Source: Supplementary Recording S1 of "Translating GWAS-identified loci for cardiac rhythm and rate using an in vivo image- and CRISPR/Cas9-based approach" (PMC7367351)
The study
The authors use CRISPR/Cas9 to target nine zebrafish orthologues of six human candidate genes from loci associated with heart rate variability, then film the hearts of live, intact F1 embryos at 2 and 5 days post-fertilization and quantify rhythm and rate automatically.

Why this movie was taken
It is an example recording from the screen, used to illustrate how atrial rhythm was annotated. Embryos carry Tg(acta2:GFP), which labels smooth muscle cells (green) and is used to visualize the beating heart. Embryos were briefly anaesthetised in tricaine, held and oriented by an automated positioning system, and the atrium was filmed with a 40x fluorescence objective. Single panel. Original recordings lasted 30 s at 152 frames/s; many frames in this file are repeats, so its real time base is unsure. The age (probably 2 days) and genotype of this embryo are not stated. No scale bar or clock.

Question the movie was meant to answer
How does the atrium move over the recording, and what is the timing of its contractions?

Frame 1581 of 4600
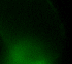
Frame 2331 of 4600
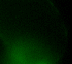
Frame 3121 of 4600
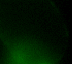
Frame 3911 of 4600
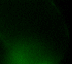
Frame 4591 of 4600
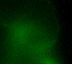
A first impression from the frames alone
One long, fully reversible arrest in the relaxed, filled state. The kymograph shows 43 regular strokes, then no stroke for about 2,115 frames (about 34 of the last and longest intervals, about 50 early cycles), then 15 regular strokes to the end. The contact-sheet frames from 2099 to 3935 all hold the same filled posture. The last beat before the stop completes its full sequence, with atrial stroke, gathering of the presumed ventricle and refilling. That makes gradual contractile failure unlikely. It favours silence of the venous-pole pacemaker or blocked exit of its impulse. A short missed beat would be ordinary in a rhythm screen. A stop lasting nearly half the recording with spontaneous full recovery is not, and the background does not explain it. GFP shows mechanics only, so electrical silence is inferred.

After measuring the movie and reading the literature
Fourteen-second reversible heart stop after gradual slowing
In one zebrafish embryo the heart slowed over 43 beats, stood still and slowly swelled for about 14 seconds, then restarted near its first rate; the source paper already defines and counts such stops and cites what is probably this recording to illustrate them.

What cannot be tested comes first: the movie shows motion only, so whether the pacemaker fell silent, and why, is inference from one event in one embryo.

The stop is genuine. The heart beats 43 times, stands still for 2,111 frames and then beats until the recording ends. At the stated 152 frames per second the stop lasts 13.9 s. Sampled frames carry fresh noise and none is duplicated; skipped frames were not checked. A beat a tenth of normal size would have stood eight standard deviations above the noise, and none appears.

The first description needs changing in three ways. First, the beats are not steady. Their spacing grows from 41.0 frames over the first ten intervals to 52.4 over the last ten. Two beat signals agree (rho 0.89 and 0.93), and the trend survives random timing errors of up to eight frames. The comparison movie SI3 does not slow. Second, posture is not held: the outer wall moves out by about three pixels and the bright mass retreats by four. I read this as passive filling. Whole-region registration did not detect the shift, but it is insensitive to so faint a wall. Third, recovery is incomplete within the movie. Rate returns at once, with first intervals of 41, 40 and 40 frames, but the first stroke is about a quarter smaller than those before the stop and later strokes remain somewhat smaller. Bleaching is not separated from this.

Slowing with nearly preserved strokes favours failing pacemaker discharge over exit block or contractile failure, though a small amplitude decline before the stop speaks the other way. Strong vagal stimulation can silence the zebrafish node, and Hcn4-depleted mice pause completely under it; neither identifies the cause here.

The claim that the event is out of the ordinary for this screen fails. The paper defines arrest as more than 2 s without contraction, counts 36 embryos (9.5%) at 2 days, and cites Recording S1, probably this file. Figure 2 plots seven arrests in two recordings, with slow drift during standstill and abrupt resumption. Figure 1 shows similar traces. What I did not find in the paper is the run-down in rate before this stop. It is one case. The useful next step is to ask, in the 36 counted arrests whose onset was filmed, how often slowing comes first.

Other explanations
1. Sinoatrial exit block with the pacemaker still firing, about 0.13. For: complete, reversible loss of strokes; venous pole not resolved. Against: no dropped beats before the gap; gradual slowing points to the pacemaker's own rate.
2. Excitation persists but contraction fails, about 0.08. For: slight amplitude decline before the stop and smaller first stroke after it. Against: last stroke near normal; no residual beat.
3. Frozen or spliced file, about 0.02. Against: fresh noise in sampled frames, continuing flicker, continuous wall displacement. Frames between the sampled ones were not checked.
4. Drift or defocus hiding the beat, about 0.02. Against: edges stay visible and diverge, and beats reappear in the same field.
5. Other or undetermined, about 0.05.
Upstream triggers (vagal, genetic, anaesthetic, hypoxic, light) cannot be ranked from this movie.

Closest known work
Nearest: PMC7367351 (source, opened). Same assay, same phenomenon, arrests counted and linked to hcn4. Left over: beat-by-beat slowing before one arrest and the measured wall displacement during it.
PMC7219707 (opened, passages): adult zebrafish sinus arrest by ECG, threshold 1.5 s, 5.1% of one-year wild types; differs in age and electrical readout.
PMC9642998 (opened, passages): adult zebrafish sinus arrest mutants; 1 of 20 wild types.
PMC5830425 (opened, passages): Hcn4-knockdown mice show complete sinus pause on vagal stimulation with delayed recovery; evoked, mammalian.
PMC8919049 (opened, passages): strong vagal stimulation can silence the zebrafish node; preload steadies and speeds it; isolated tissue.
PMC13498993 (opened, passages): tricaine alone did not change mean rate at 2-3 dpf; does not test arrests after this protocol.
PMC9281569 (opened by keyword; only abstract matched).

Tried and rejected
Residual beating in the stop: the ripple is global and proportional to brightness (map correlation 0.96), with a peak shared with SI3, so it is read as illumination or camera flicker. The largest quiet shape mode follows it (r 0.73).
Registration of regions gave near-zero shifts, against distension; it was judged insensitive to the faint wall at 72x64 pixels because the edge positions moved 3-4 pixels and the wall kymograph shows the shift. The left edge gave an erratic position and is not used.
Exponential fit of dimming (about 570 frames) mixes bleaching with distension; not used as a filling rate.
SI4 as a slowing control: period jumps between 25 and 51 frames, unusable. Flicker could not be computed for SI4 (NaN).
Beat-time jitter of up to 8 frames lowers rho from 0.89 to about 0.48, as added noise should, but never abolished the trend in the 95% range.

